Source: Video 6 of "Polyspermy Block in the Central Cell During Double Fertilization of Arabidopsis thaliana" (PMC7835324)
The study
A pollen tube releases two sperm cells between two female gametes, the egg cell and the central cell. The authors damage single cells inside ovules with a femtosecond pulse laser, or supply pollen with extra sperm cells, and film how the sperm cells behave.

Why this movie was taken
It tests irradiation of the central cell nucleus (880-nm laser, 2–3 h after pollination). Ovules assessed had a reduced GFP signal in that nucleus but no change in plasma membrane shape. Ovules and a pollinated, cut stigma lie on pollen medium (semi-in vivo assay). Green: H2B-GFP, nuclei of the ovule, including female gametophyte cells. Magenta: HTR10-mRFP, sperm nuclei. Autofluorescence outlines the embryo sac. White and yellow arrowheads follow the two sperm nuclei. Single panel; spinning-disc maximum projections of seven planes 3 µm apart, every 5 min, 0–120 min. The clock is elapsed time, not time from sperm release. Imaging began about 5–6 h after pollination. Scale bar 20 µm.

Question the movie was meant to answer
Where do the two sperm nuclei go, and how do they behave over time, when the central cell nucleus has been irradiated?

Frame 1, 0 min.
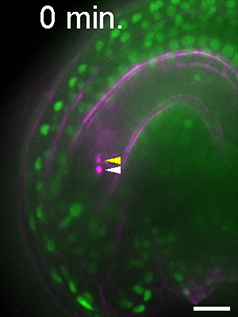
The ovule's integument nuclei carry H2B-GFP and enclose a curved embryo sac, whose boundary shows by autofluorescence. In Arabidopsis, the egg cell and two synergids lie at the micropylar end, and the large central cell fills most of the rest. A pollen tube bursts into a synergid and delivers two sperm cells to the egg–central cell boundary. They pause there for some minutes before one fuses with each gamete. In other work, female F-actin then carries each sperm nucleus to its partner nucleus (PMC6491811), and sperm histone signal disperses inside it after fusion (PMC7586128).

Irradiating the central cell nucleus asks whether the central cell still needs an intact nucleus to accept a sperm cell and draw in its nucleus, and whether the egg's fertilization is affected.

Discharge has already happened: two HTR10-mRFP sperm nuclei, each about 3 µm wide, lie about 5 µm apart, probably near the egg–central cell boundary. Neither shows clear decondensation. A faint H2B-GFP disc about 8 µm across, its centre 6–8 µm from the nearer sperm nucleus, is probably the egg nucleus. The much brighter round nucleus about 20 µm farther micropylar is probably a synergid's. No bright central cell nucleus stands out, consistent with the irradiation. The haze about 15 µm chalazal to the sperm probably marks its surroundings, since autofluorescence also surrounds this nucleus in other work (PMC10756760). Whether either sperm has fused cannot be judged, because membranes are unlabelled.

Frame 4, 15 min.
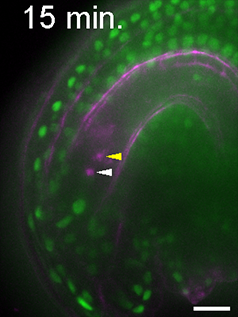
The two sperm nuclei have begun to part, as expected once each sperm leaves the shared boundary and is taken up by a different gamete. Their separation grows from about 5 to 10 µm, with more than half of that in the first 5 minutes, then slow drift. The white-arrowhead nucleus moves about 5 µm sideways and slightly micropylar, which brings it to the rim of the faint H2B-GFP disc that is probably the egg nucleus: their centres are now about 4 µm apart. The yellow-arrowhead nucleus shifts only about 2 µm chalazally, toward the central cell. Probably both sperm have fused and F-actin is now drawing the nuclei apart, but without a membrane marker, sperm cells merely repositioning remains possible.

The chalazal nucleus was compact and bright at 5 minutes, so its earlier irregularity was not decondensation. By 15 minutes both nuclei are dimmer, and the egg-side one is slightly broader, which could mean early decondensation, but bleaching or movement out of focus would look similar.

The egg-side sperm nucleus therefore seems to reach its partner quickly, over a journey of only a few micrometres; contact in projection does not yet show that the nuclei have fused.

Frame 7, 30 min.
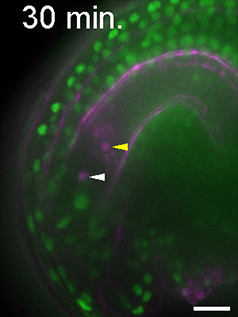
The two sperm nuclei now travel to opposite sides, as expected if each sperm has fused with a different gamete. Their separation doubles from about 10 to 20 µm, mostly in the first 10 minutes. The yellow-arrowhead nucleus moves roughly 6 µm, chalazally and sideways, leaving faint granular signal behind and reaching the micropylar side of the haze that probably surrounds the damaged central cell nucleus. The white-arrowhead nucleus shifts about 4–5 µm onto the faint egg nucleus, which hardly moves; their centres are now about 2.5 µm apart, within the radius of the larger nucleus. This is probably the start of nuclear contact, although overlap in a projection could hide a gap in depth.

Such opposed movement, with little shift in surrounding tissue, makes double fusion with F-actin transport more likely than passive repositioning. If so, the central cell can still take up and begin moving a sperm nucleus despite nuclear damage.

The egg-side HTR10-mRFP signal widens from about 3.6 to 4.5 µm as its peak falls, hinting at chromatin loosening on arrival. The chalazal one dims and looks wider at 30 minutes only, which defocus could explain. The bright, probably synergid, nucleus moves several micrometres toward the egg nucleus, from about 16 to 13 µm between centres.

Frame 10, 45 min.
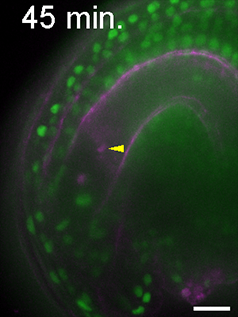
The chalazal sperm nucleus has stalled, while the egg-side one (no longer marked) has settled on its probable partner. The egg-side sperm nucleus stays about 2 µm from the centre of the faint H2B-GFP disc, inside its outline in projection, and remains about 4.5 µm wide, broader than at the start. Probably karyogamy is under way there, although nuclear membranes are not labelled. The bright nucleus, probably a synergid's, keeps shifting chalazally, to about 12 µm from the sperm nucleus; its flattened look at 45 minutes is a change of shape or tilt.

The yellow-arrowhead nucleus gains no chalazal ground, instead sliding about 2 µm sideways and slightly back from the haze. It becomes fainter, irregular and slightly elongated rather than swelling, so lasting chromatin loosening there is not supported. It lies at the edge of the hazy central cell cytoplasm, with the darker egg region on its other side. Probably the damaged nucleus gives F-actin transport no effective destination, but a sperm still held at the gamete boundary now seems harder to exclude than I suggested at 30 minutes.

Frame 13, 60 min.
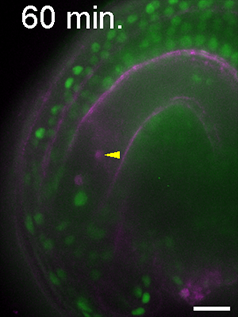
The two sperm nuclei remain on different courses: the chalazal one retreats while the egg-side one spreads within its probable partner. The yellow-arrowhead nucleus slips nearly 5 µm back toward the egg side by 55 minutes, then holds at the micropylar edge of the hazy cytoplasm, about 12 µm from where the haze was centred. It is compact and round at 50 and 60 minutes, so its irregular shape at 45 minutes was not lasting, and its near-disappearance at 55 was probably defocus. It shows no clear decondensation. This weakens the case for sustained transport through the central cell: it may be fused but lack a functioning F-actin route or target nucleus, or still be an unfused sperm cell.

The egg-side sperm nucleus stays over the faint egg nucleus and widens to about 5 µm, looking ring-like at 60 minutes. Its total HTR10-mRFP signal has not clearly fallen while its peak has, as expected when sperm chromatin loosens inside the egg nucleus, although a focus change could contribute. The bright, probably synergid, nucleus is round again and sits about 10–11 µm from both.

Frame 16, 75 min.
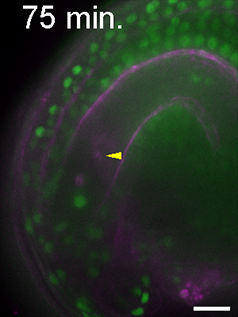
Neither sperm nucleus travels further: one is lodged at its probable partner and the other is stalled. The egg-side sperm nucleus stays put about 2 µm from the centre of the faint egg nucleus and keeps its width of about 5 µm, which fits chromatin loosened during karyogamy, though the ring seen at 60 minutes is not clearly maintained. The bright nucleus, probably a synergid's, slips about 1–1.5 µm toward the micropyle after 65 minutes, so its earlier chalazal shift has ended.

The yellow-arrowhead nucleus remains within 1–2 µm of its place at the edge of the hazy cytoplasm. It is compact at 65 minutes, broader and softer at 70, and barely distinguishable at 75. It fades more than the other sperm nucleus, so uniform bleaching is not enough to explain it. Chromatin decondensation with dilution of HTR10-mRFP is possible, but defocus is at least as likely after its reversible fading at 55 minutes. Continued stalling fits a lack of effective transport to a nuclear partner, without settling whether this sperm has fused.

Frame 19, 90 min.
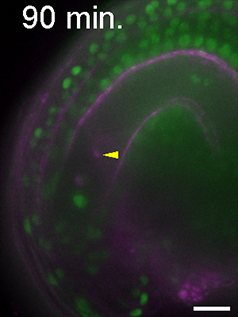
The difference between the two sperm nuclei continues: one lies in its probable partner and loses signal, the other waits in condensed form. The yellow-arrowhead nucleus stays within 1–2 µm of its place at the edge of the hazy cytoplasm. It is visible again as a small, compact spot from 80 minutes, so its fading at 75 minutes was probably defocus rather than dispersal of HTR10-mRFP by chromatin decondensation. In this study's non-irradiated ovule, the chalazal sperm nucleus reached the central cell nucleus region and dispersed within about 30 minutes of parting from its twin. About an hour without net chalazal progress here therefore suggests that delivery or nuclear fusion has failed. The partner itself cannot be followed, because irradiation reduced its H2B-GFP. A lost F-actin route or a sperm that has not fused would look the same.

On the egg side, the sperm nucleus keeps its place about 2 µm from the centre of the faint egg nucleus and becomes fainter and softer-edged. This fits HTR10-mRFP spreading within the egg nucleus after fusion, with bleaching or defocus possibly adding to it. The bright, probably synergid, nucleus stays about 11 µm away, with only positional jitter.

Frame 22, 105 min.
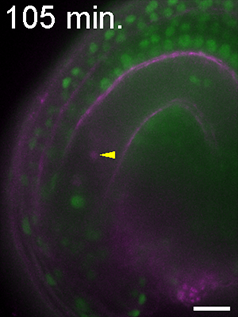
The egg-side sperm nucleus is probably dispersing its chromatin within the egg nucleus, while the chalazal one remains stalled and condensed. The nuclei shift together by about 1–1.5 µm, largely with the surrounding ovule tissue, so none is migrating: the two sperm nuclei remain about 17 µm apart, and the egg-side one lies only about 1 µm from the centre of the faint H2B-GFP disc.

The egg-side HTR10-mRFP signal becomes fainter from 95 minutes, ending as a pale, possibly ring-like patch about 5 µm wide. The yellow-arrowhead nucleus stays compact through 100 minutes and only softens at 105. Bleaching alone should not favour one nucleus, so dilution of sperm histone in the fused egg nucleus is the likeliest reading, though defocus could contribute.

The bright H2B-GFP nucleus, about 11 µm away, is probably a synergid's and takes no part. The chalazal nucleus shows no visible partner, but a central cell nucleus with reduced H2B-GFP would not be seen.

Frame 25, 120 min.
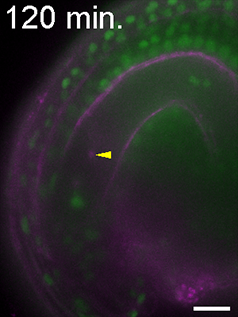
The two sperm nuclei end with different fates: the egg-side one has probably merged into the egg nucleus, while the chalazal one is still condensed. The yellow-arrowhead nucleus stays small, about 3–4 µm wide, moving only about 1 µm relative to the surrounding tissue. The egg-side nucleus fades further and is barely detectable at 120 minutes, about 1 µm from the centre of the faint H2B-GFP disc.

That fading fits dilution of HTR10-mRFP in the fertilized egg nucleus; in other work, sperm histone signal is no longer visible in normally fused nuclei but stays punctate when nuclear fusion fails (PMC7586128). The chalazal nucleus keeps its signal over the same minutes, so bleaching alone cannot explain the loss, although defocus may contribute. The bright nucleus 10–11 µm micropylar is probably the surviving synergid's and never joins either sperm nucleus.

The chalazal nucleus has now spent over an hour without net chalazal progress. Probably the irradiated central cell lacks a nucleus, or a working F-actin route, that could receive it; an unfused sperm cell remains possible. Two small H2B-GFP nuclei farther chalazally, perhaps antipodal, stay put and do not approach it.

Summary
In double fertilization, one sperm nucleus joins the egg nucleus and the other joins the central cell nucleus. In other work, both are carried by female F-actin (PMC6491811). Here, with the central cell nucleus irradiated, two condensed sperm nuclei begin about 5 µm apart (0 min) and move to opposite sides, reaching about 20 µm apart by 30 min. This probably means each has entered a different gamete, though membranes are unlabelled.

The egg-side nucleus reaches the rim of a faint H2B-GFP disc, probably the egg nucleus, by about 15 min and overlaps it from 20–30 min. There its HTR10-mRFP signal widens from about 3 to 5 µm by 60 min and is almost gone at 120 min, which fits karyogamy with dispersal of sperm chromatin. The chalazal nucleus advances to the edge of the haze around the central cell nucleus region by 30 min, stalls, and slips back by 55 min. It then wanders within 1–2 µm until 120 min, compact whenever in focus. Irradiation probably left the central cell unable to complete nuclear delivery or fusion, while the egg was fertilized.

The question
The movie answers most of this. The sperm nuclei separate toward the egg and central cell sides (0–30 min). The white-arrowhead nucleus, unmarked after 30 min, stays over the faint egg nucleus, broadens and fades (30–120 min), so egg karyogamy is likely, though overlap is seen only in projection. The yellow-arrowhead nucleus roams near the micropylar edge of the hazy central cell cytoplasm and stays condensed (60, 90 and 120 min). In this study's non-irradiated ovule, the chalazal sperm nucleus dispersed at the central cell nucleus region within about 30 min of parting from its twin, and the egg-side one faded much as here. The published caption assigns the arrowheads the other way round, but here yellow marks the nucleus on the central cell side. Plasma-membrane fusion cannot be judged directly, and with one ovule the stall cannot be firmly attributed to the irradiation.

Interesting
First, the chalazal sperm nucleus advances toward the haze, then retreats as that haze fades (0–60 min). Transport may start without an intact target nucleus but not be sustained. Confidence is low to moderate; membrane and F-actin markers, with irradiation of cytoplasm as control, would test it.

Second, the bright round H2B-GFP nucleus, probably the surviving synergid's, moves about 6–7 µm toward the egg nucleus by 60 min and then stops. In other work, that synergid later fuses with the central cell, and this requires central cell fertilization (PMC8837274), so its fate here could report whether the irradiated central cell was truly fertilized. The movement is fairly certain, its meaning is a guess; a synergid-specific marker filmed for longer would decide.

Third, the outer integument shifts outward by roughly 4–5 µm over two hours, while the outer wall at the chalazal bend of the sac barely moves. The ovule may be swelling, through fertilization-triggered growth or water uptake from the medium, or may simply be tilting. Confidence in swelling is low; volumetric imaging of unpollinated, unirradiated and irradiated ovules would separate these.

